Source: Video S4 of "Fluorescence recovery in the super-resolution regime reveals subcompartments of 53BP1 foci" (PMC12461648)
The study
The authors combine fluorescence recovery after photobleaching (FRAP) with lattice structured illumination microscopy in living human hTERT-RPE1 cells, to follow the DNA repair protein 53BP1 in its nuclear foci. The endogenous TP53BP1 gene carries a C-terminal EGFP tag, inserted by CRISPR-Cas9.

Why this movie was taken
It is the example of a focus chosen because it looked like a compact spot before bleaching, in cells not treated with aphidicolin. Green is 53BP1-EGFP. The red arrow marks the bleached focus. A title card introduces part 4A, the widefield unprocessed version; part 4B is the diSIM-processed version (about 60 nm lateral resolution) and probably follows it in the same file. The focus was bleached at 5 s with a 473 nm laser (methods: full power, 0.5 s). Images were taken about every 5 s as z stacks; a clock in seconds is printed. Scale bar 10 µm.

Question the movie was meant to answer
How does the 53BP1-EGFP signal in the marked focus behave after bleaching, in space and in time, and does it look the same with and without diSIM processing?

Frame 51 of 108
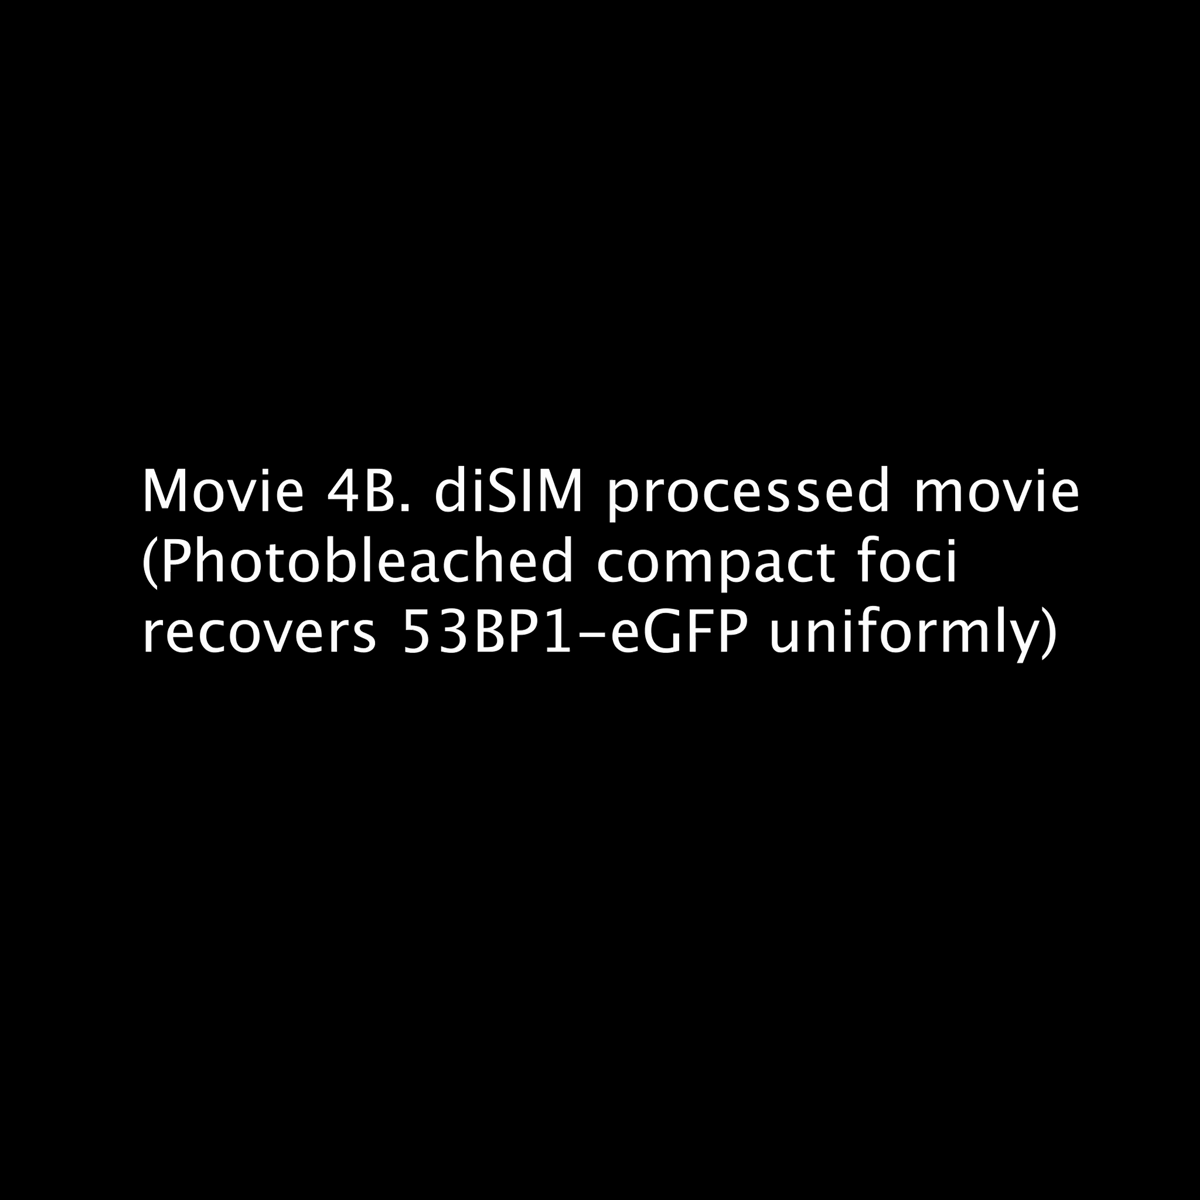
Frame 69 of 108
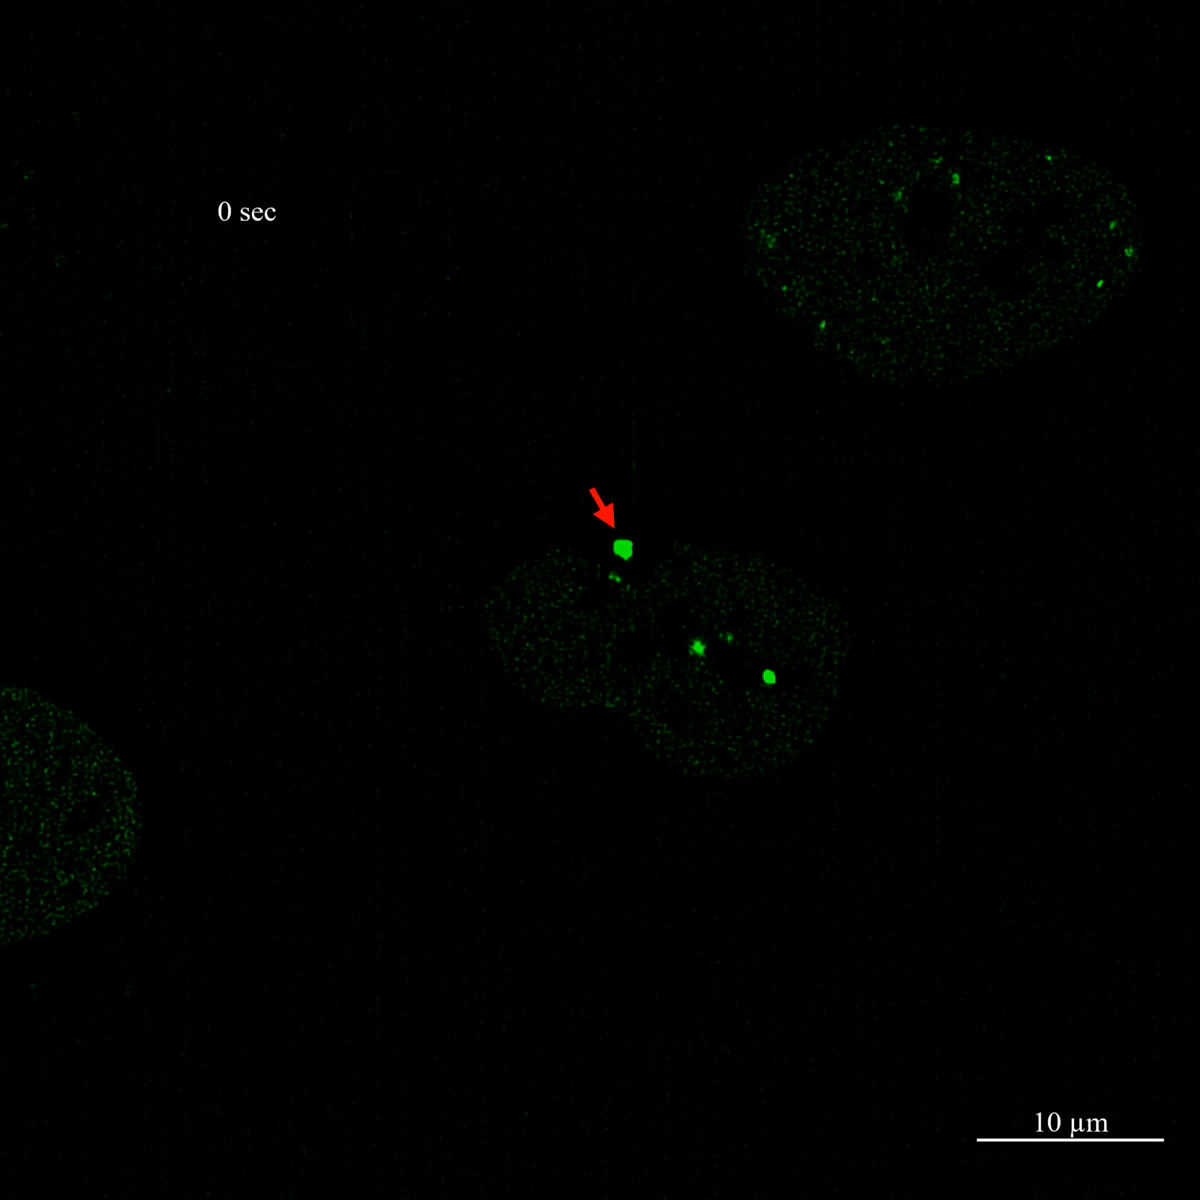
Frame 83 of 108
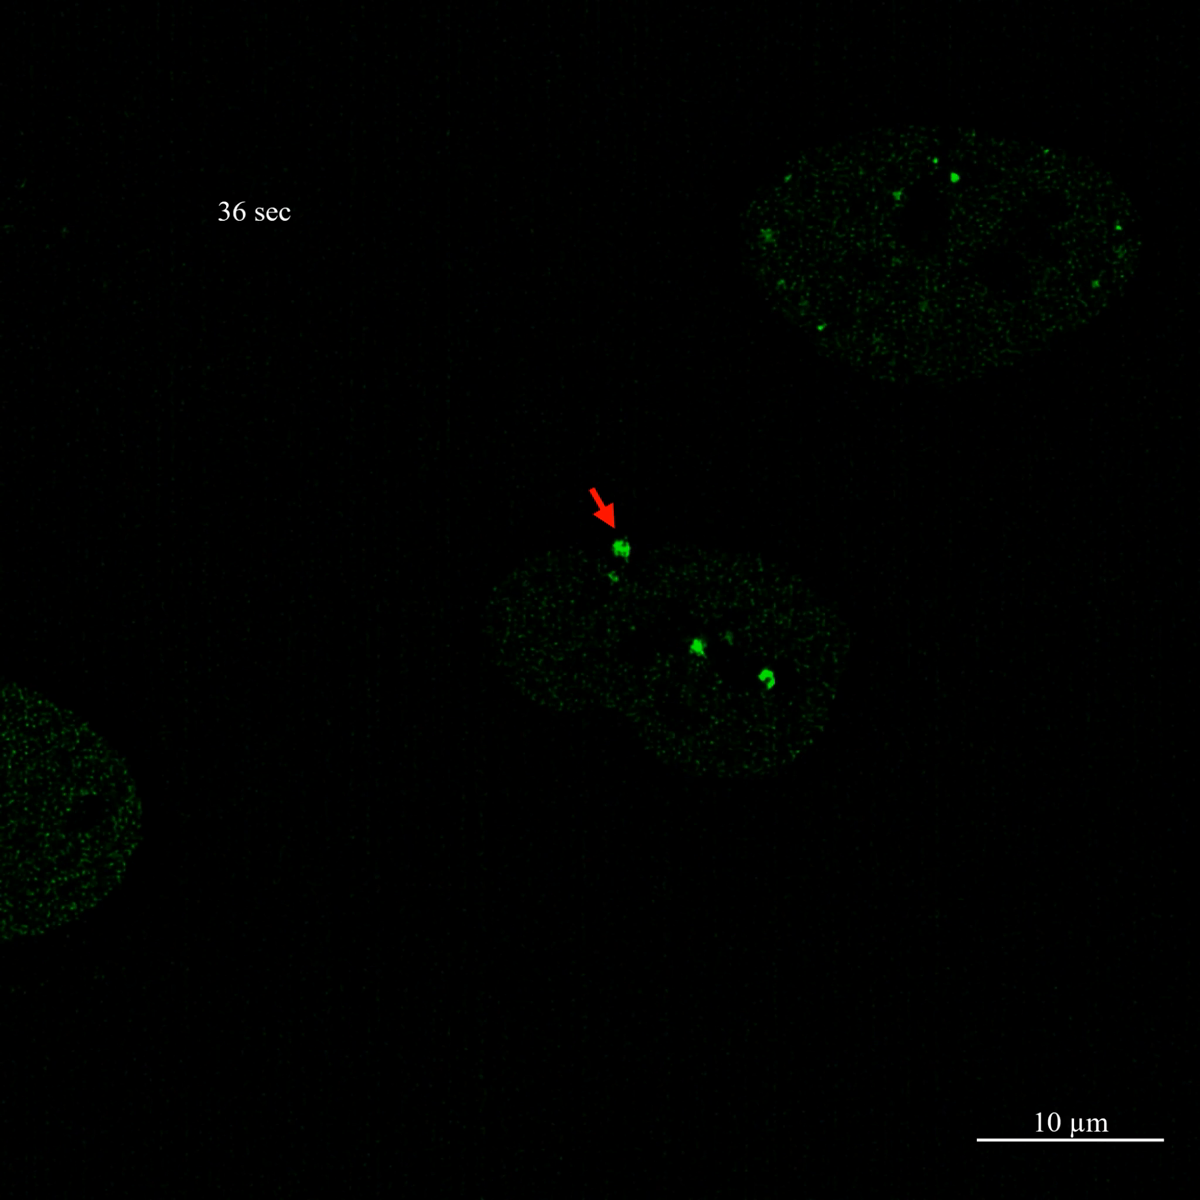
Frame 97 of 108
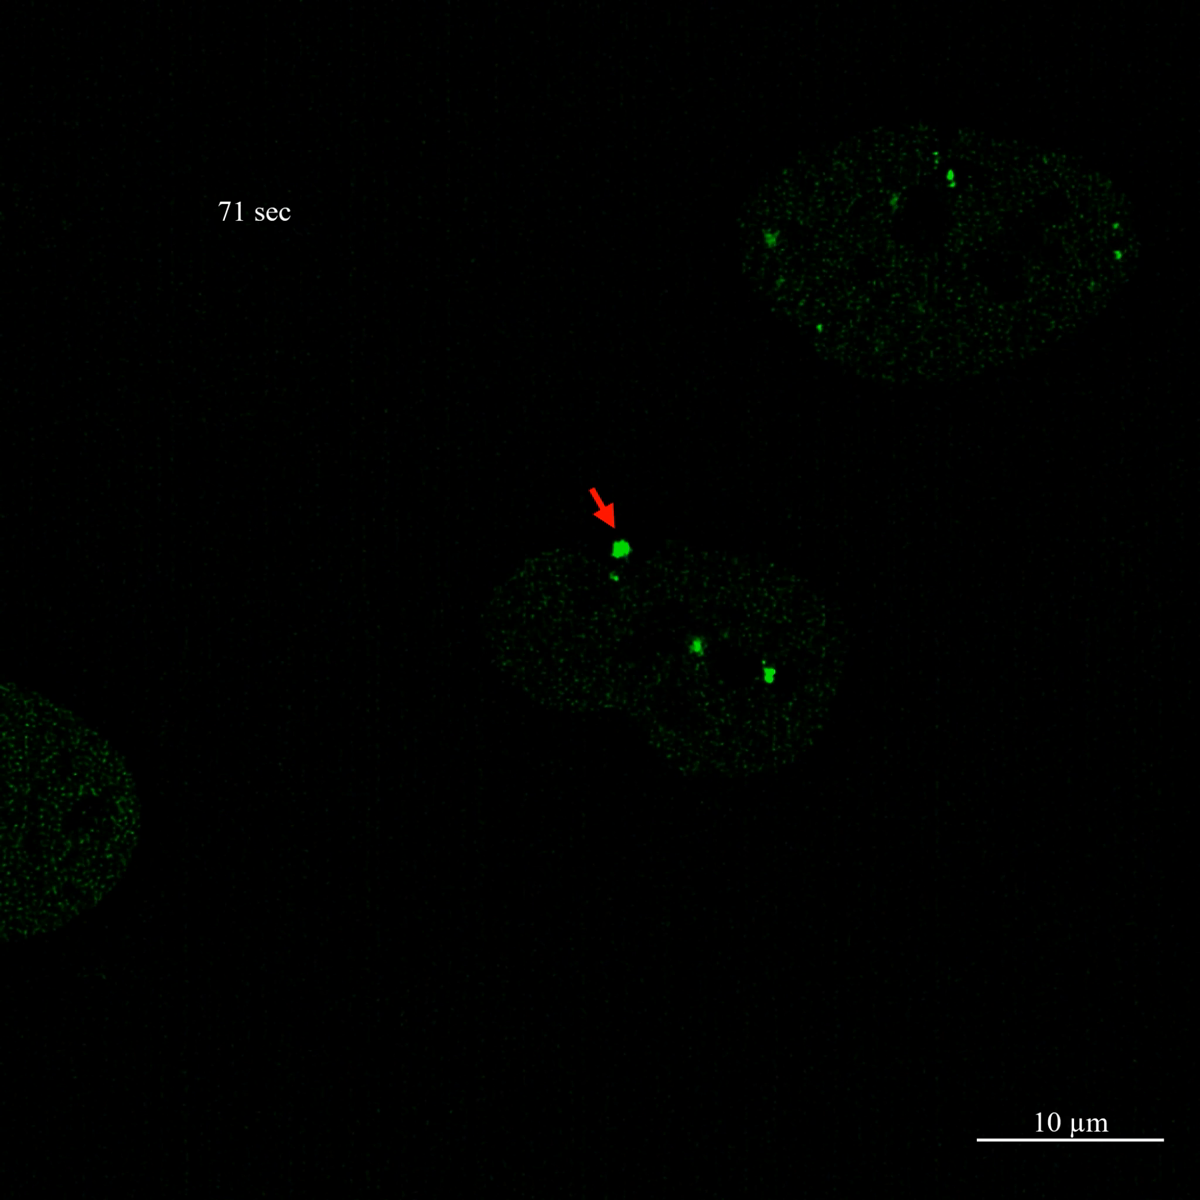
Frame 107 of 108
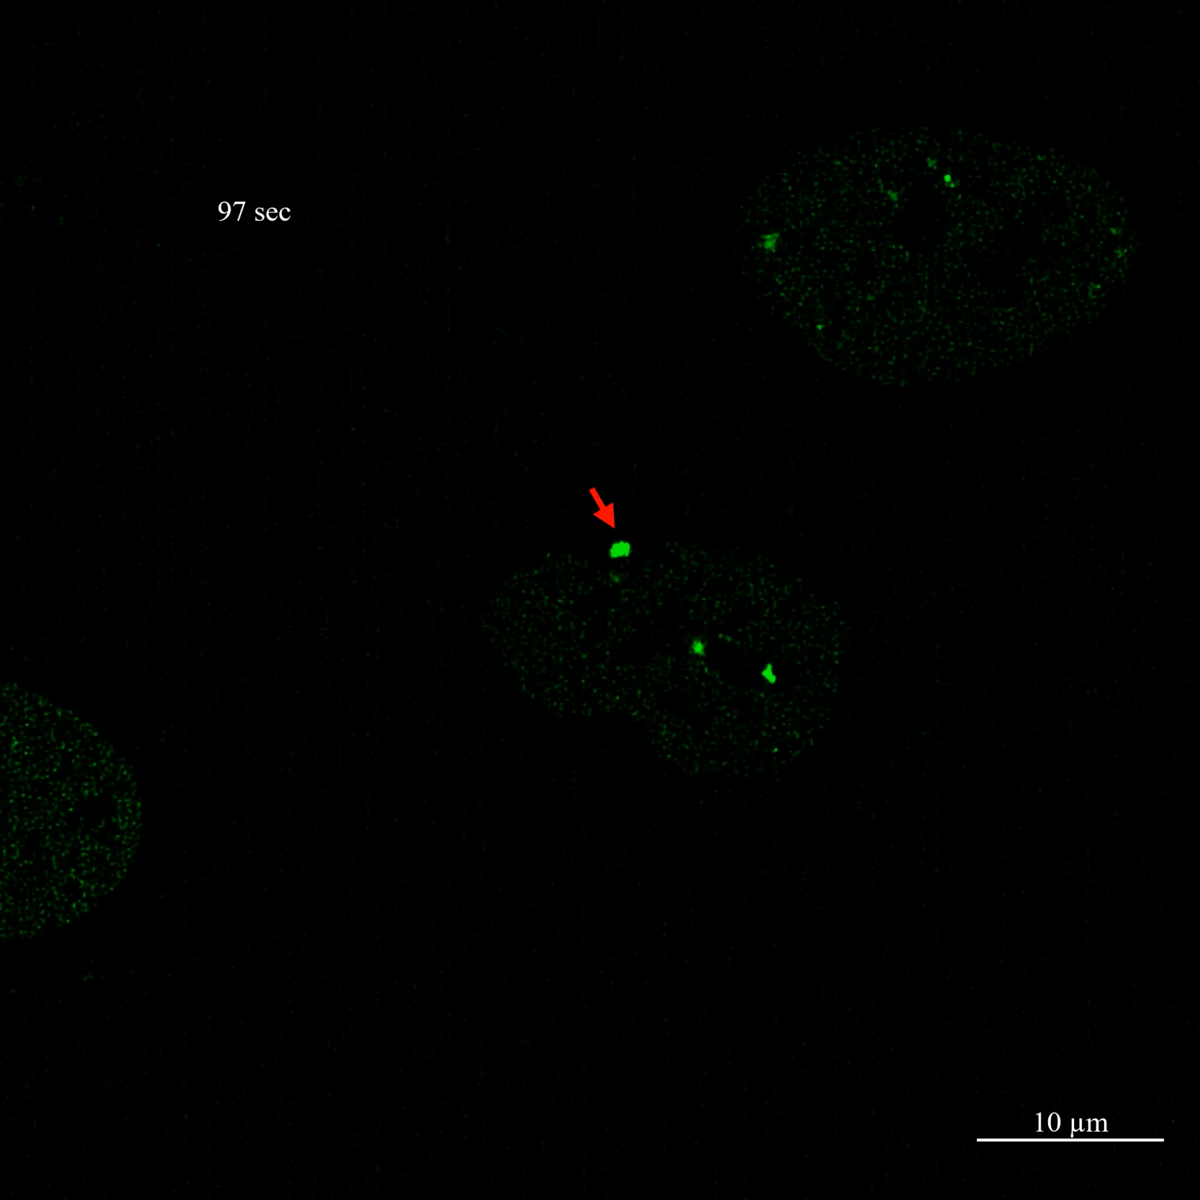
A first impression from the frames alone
The 'compact' focus passes through a grainy, lobed state while dim, and looks solid only once bright. Seen: in diSIM the refilling focus is grainy at 10 to 36 s, clover-like at 41 s, lobed at 51 s, and turns nearly solid from 56 s, as most of it reaches the display maximum. It was also clipped before the bleach. Inference: the compact versus amorphous distinction may depend partly on brightness, and a saturated body could hide a nanodomain scaffold that partial refilling exposes. The grains correlate only weakly between images, so reconstruction of weak signal is a serious alternative. This bears directly on the card's claim of uniform recovery.

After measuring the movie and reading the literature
Solid look of "compact" repair spot is clipping
In the one movie of a "compact" DNA-repair spot, the refilling spot looks grainy while dim and solid only once most of its pixels hit the display maximum, so its late smoothness is largely a display effect, and whether the grain is real structure or image-processing noise cannot be settled from this movie.

The deciding tests could not be run: unclipped raw diSIM data, and an unbleached compact focus at matched low light. What follows rests on one compact focus in one movie.

53BP1 gathers at DNA breaks in condensate-like foci. The paper says compact foci refill uniformly and amorphous foci refill in subcompartments. Video S4 is its compact example.

The reported sequence is there. In diSIM the focus is a flat block, 94% clipped, before bleaching. It is grainy and almost unclipped at 15-20 s (CV about 0.33), lobed at 41-51 s with 57-59% of pixels at the display maximum, and nearly solid later (CV 0.06, 82% clipped at frame 98). Raising the gain on amorphous images also lowers their texture, though not to 0.06. The late smoothness is therefore mainly a display effect, and some real filling-in is not excluded. The two amorphous FRAP movies are also 55-75% clipped before bleaching.

The paper shows much of this without discussing it. Captions disclose the saturation. Fig 2B prints an unsaturated pre-bleach focus that is lumpy, then ragged to 90 s. Fig S3A, apparently the same nucleus, shows a grainy focus at 40 s. Compact foci in Fig 6A are grainy to 175 s. The text calls recovery uniform.

Is the grain a lasting scaffold? Its texture repeats only slightly between images 5 s apart (+0.09 above a rotated null, sem 0.05, 6 of 8 pairs positive; +0.01 at 10 s, +0.05 at 15 s). The test does find lasting structure elsewhere: +0.27 and +0.22 in two of two amorphous foci, unchanged after artificial clipping, with 0 of 39 eight-pair windows as low as 0.09.

Three results limit this. Two unbleached foci in the same nucleus also score low (+0.14 and +0.10), one of them bright, so weak signal alone does not explain low persistence. Round foci have a higher null. And three bleached foci cannot test the paper's two classes. I therefore do not claim that the test supports or refutes the compact/amorphous split. Reconstruction noise (0.45), fast or z-shifting real texture (0.35) and a lasting scaffold (0.2) all stay open.

Uneven 53BP1 foci are already known from STED of fixed cells. What remains is a caution: in this video "uniform" means one cohesive body, not demonstrated internal smoothness.

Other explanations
A. Lasting nanodomain scaffold hidden by saturation (0.2). For: lumpy unsaturated pre-bleach image; published STED nanostructure in fixed cells; 6 of 8 pairs positive. Against: persistence +0.09 at 5 s and +0.01 at 10 s. B. Real but fast-changing texture or z change (0.35). For: the unbleached focus (769,677) changes outline between images (mask overlap 0.72-0.74). Against: the haloed focus of the same nucleus is stable (0.86-0.87), so whole-nucleus drift is not enough. C. Reconstruction noise (0.45). For: low persistence while dim; dim unbleached satellite similar (+0.10), though it is small. Against: low persistence also in a bright focus. D. The compact/amorphous split is only brightness (0.2, untested as a class claim: 1 compact and 2 amorphous bleached foci). For: all three are heavily clipped before bleach. Against: amorphous foci keep structure after re-clipping and did not become solid. Caution: amorphous foci are less round, which lowers their rotation null (0.31-0.34 against 0.47) and may inflate their difference.

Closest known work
Nearest opened: PMC12461648 (source) prints the ragged compact focus in Fig 2B and S3A and reads it as uniform. What is left as new is only the measured clipping time course and the texture-persistence test, on one compact focus. PMC5240115 (opened in part): STED of fixed, irradiated HeLa cells, 53BP1 foci with nanostructures of mean size 129 nm; same idea of uneven foci, but no live recovery and no compact/amorphous comparison. PMC9758202 (opened, no mention of 53BP1): by its abstract, classical FRAP fails to separate phase separation from clustered binding; a caution only. PMC5111067 (not opened; abstract): SIM reconstruction artefacts in general. PMC6321197 (not opened): single-molecule localisation of 53BP1 foci.

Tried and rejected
A plain band-passed correlation looked persistent (0.57), but rotated copies gave 0.48: mostly round envelope. Diffuse speckle gave 0.09 to 0.93 under best-shift search, so no clean noise reference. The satellite focus is too small for a matched low-light control. Autocorrelation grain size was limited by compression and scaling. Withdrawn after the check: my earlier statement that the persistence test favours the authors' two classes; it rests on 1 compact and 2 amorphous foci, shape affects the null, and one bright unbleached focus in the same nucleus also scores low (+0.14). The first crop missed the focus; one script failed on import.

